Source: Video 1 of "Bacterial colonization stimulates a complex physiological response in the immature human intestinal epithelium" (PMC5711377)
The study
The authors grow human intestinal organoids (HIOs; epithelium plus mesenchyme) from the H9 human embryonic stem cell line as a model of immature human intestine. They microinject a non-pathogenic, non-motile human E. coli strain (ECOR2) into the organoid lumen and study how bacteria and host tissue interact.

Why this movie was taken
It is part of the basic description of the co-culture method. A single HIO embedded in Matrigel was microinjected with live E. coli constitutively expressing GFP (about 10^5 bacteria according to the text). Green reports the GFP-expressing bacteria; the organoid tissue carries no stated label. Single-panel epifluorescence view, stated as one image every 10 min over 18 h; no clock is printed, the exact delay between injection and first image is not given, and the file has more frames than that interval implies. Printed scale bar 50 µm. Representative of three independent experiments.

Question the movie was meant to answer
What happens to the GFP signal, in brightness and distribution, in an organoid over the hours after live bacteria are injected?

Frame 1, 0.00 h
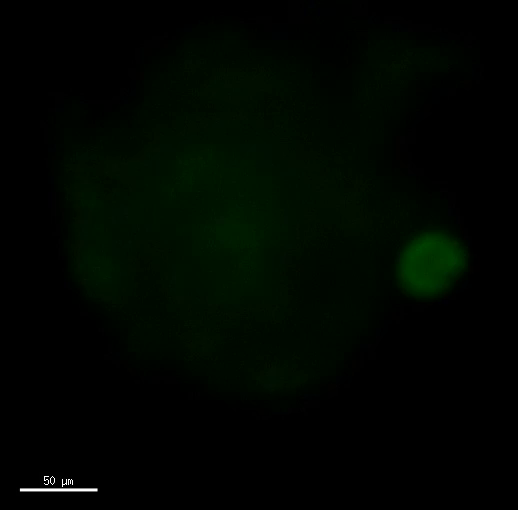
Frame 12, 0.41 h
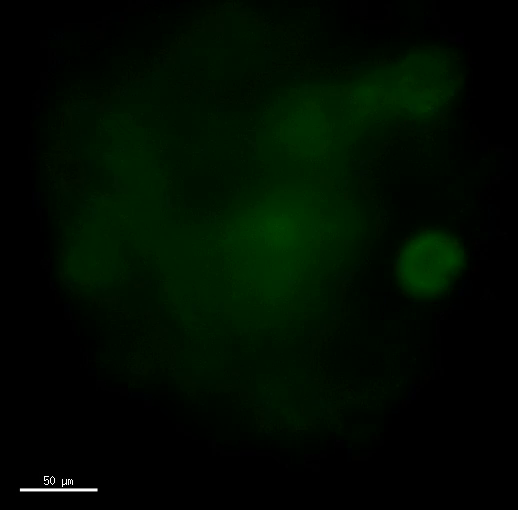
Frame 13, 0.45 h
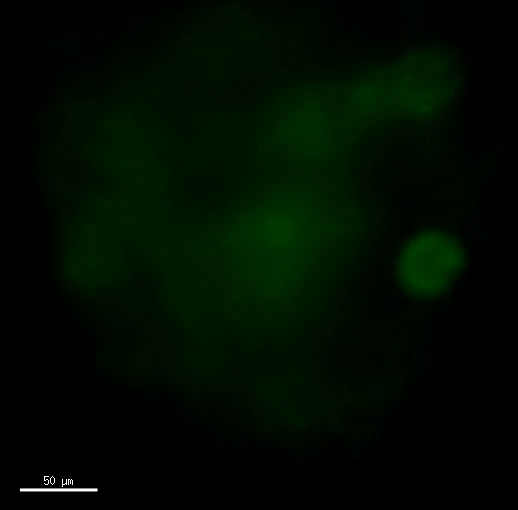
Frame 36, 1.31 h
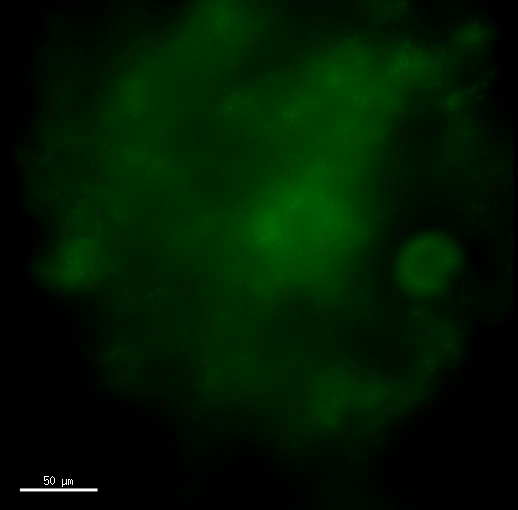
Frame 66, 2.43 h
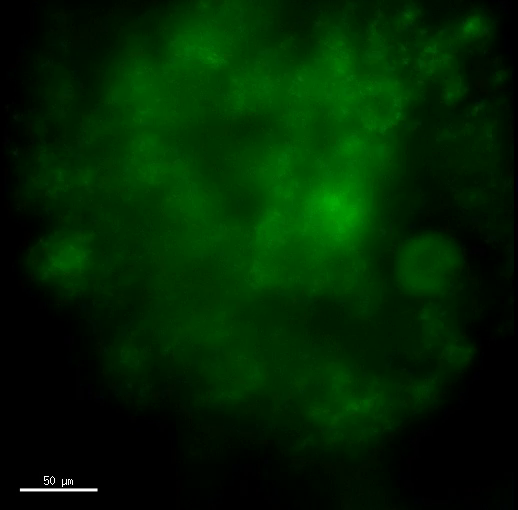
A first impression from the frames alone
Bacterial signal rises at once, then decelerates with no visible exponential phase. The frames show displayed GFP rising steeply from the first exposures, almost linearly for about 1.5–2 h, then ever more slowly; earlier measurements put half the gain by about 2 h and 90% by about 8 h. Non-motile E. coli dividing freely in fresh medium should show a lag and then an accelerating rise. Immediate deceleration suggests one of three things: the population was close to its local limit soon after injection, GFP maturation was capped by falling oxygen while cells kept dividing, or the early rise was mostly lumen coming into focus. Each has different biology: fast luminal oxygen loss, early host restriction, or no strong growth at all. GFP's need for oxygen is established; which cause applies here is inference.

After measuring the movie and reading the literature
Injected gut bacteria caught already slowing down
In the one mini-gut filmed, the bacterial glow climbs from the first image and soon slows, most simply (though not tested) because so many bacteria were injected that filming began when they were nearing the limit the mini-gut can hold; the lag in the published curve looks like the effect of an intensity cut-off.

The tests that would settle the cause cannot be run: there is one movie of one organoid, with no live counts, oxygen readings or killed-bacteria control during the rise.

What is seen: displayed green light rises from the first of 81 distinct images and then slows. In the region visible at the start, steps are nearly equal (4.8, 5.6, 5.3, 5.3, 5.2, 5.0), then shrink, and relative growth falls in 81% of 1,076 blocks. Synthetic populations starting at 1% or 5% of their limit accelerate for 18 or 11 steps; the movie stops at step 3.

What speaks against it: 24% of 1,530 bright blocks rise more in the second six images than in the first. The marginal sphere loses contrast (47 to 38 by image 6, 25 by the end); if that is bleaching, the corrected organoid accelerates for four steps, slows to about image 30, and gains again late. A gamma of 2 would also lengthen acceleration. So early slowing is real on screen, but 'no exponential phase' is not established for raw light. The times are uncertain too: caption, supplied clock and Figure 1A imply 10, 13.5 and 18 min per image.

The source figure first seems to contradict the finding, with two flat points and an accelerating rise. Adding only movie pixels above about 40 of 255 reproduces that plot to about 2%, and above this level the first two images contain only the sphere. The plotted lag is best read as a cut-off effect (inference), so the curve should not be used to estimate growth rate.

Refocusing fits worst: light rises about sevenfold while fine texture weakens. The best explanation is ordinary. The dose was near 10^5, counts at 24 h hardly depend on dose, and an hour of antibiotic medium follows injection. Logistic fits put the first image at 16-37% of the limit, depending on black level. Fast-then-slow growth of E. coli in such organoids was reported from live counts in PMC5470682: 30 min doubling for four hours, then about three hours.

Oxygen-limited maturation or refilling of GFP may contribute; oxygen data at 0, 24 and 48 h cannot separate these from slower division. What remains new is small: slowing from the first images at high dose in one organoid, and a caution about Figure 1A.

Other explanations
1. GFP maturation limited by falling oxygen while cells keep dividing. For: luminal O2 falls with CFU, near zero at about 10^5 CFU at 24 h (Fig 4A,B); GFP needs oxygen (established). Against: live counts also slow in such organoids. Untested: O2 only at 0, 24, 48 h. 13% as main cause; contributor perhaps 35%.
2. Injected stationary-phase cells refilling with GFP, little division. For: overnight culture diluted in PBS; near-linear start. Against: nothing direct; no per-cell data. 12%.
3. Bleaching or loss of excitation reduces the later signal. For: sphere contrast falls 47.2 to 24.9. Against: slowing to image 30 survives correction. The sphere's own identity is unknown. 7% as main cause.
4. Display encoding hides an exponential rise. For: gamma 2 moves peak rate to step 7. Against: Fig 1A is reproduced with gamma 0.9-1.0, so movie and plotted values are near-linear with each other; link to camera counts unknown. 7%.
5. Lumen coming into focus. For: texture sharpens later. Against: widefield integrated light is largely kept under defocus (established), yet it rises about 7-fold in 10 images; core fine texture relative to mean falls (0.033 to 0.015, images 0-6) during the steep rise; sphere edge gradient 3.3-3.6. 4%.
6. Host antimicrobial peptides. BD-2 measured at 24 h (Fig 6); in vitro it lowers final density with little effect on early log growth. 2%.

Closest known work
Nearest: PMC5470682 (opened by passages). Same: E. coli in stem-cell-derived intestinal organoid lumen grows fast then slow (30 min, then about 3 h doubling after 4 h), nutrient or oxygen depletion suggested. Differs: 100-fold lower dose, other strains, live counts not GFP. Left as new: slowing visible from the first images at high dose, in one organoid, and the cut-off reading of Fig 1A.
PMC5711377 (source, opened): dose-independent 24 h CFU and the Fig 1A curve.
PMC8779378 (opened by passages): GFP E. coli in HIOs; mean fluorescence did not track visible counts because of autofluorescence, and counts depend on z-height. A caution for this readout.
PMC7657587 (opened by passages): ECOR2 in HIOs, 24 h endpoint counts.
PMC7343996 (opened by passages): Nissle from 10^3 to over 10^7 CFU in 3 days.
PMC3439463 (search result only): eGFP chromophore needs oxygen.

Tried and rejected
Top clipping: absent early. Refocusing as main cause: rejected. Sphere as proof of constant exposure: withdrawn, since its surround-subtracted contrast falls; a gain increase is still unlikely, because the sphere does not brighten. Fig 1A as proof of a lag and exponential phase: rejected. Growth rates from early log slopes: rejected, inflated by cut-off and black floor. A precise 'one third of the limit' start: widened to 16-37%. Gamma 1 relative to camera counts: could not be shown. Clock: 10, 13.5 and 18 min per image disagree; 18 fits Fig 1A best, the true interval is unresolved.

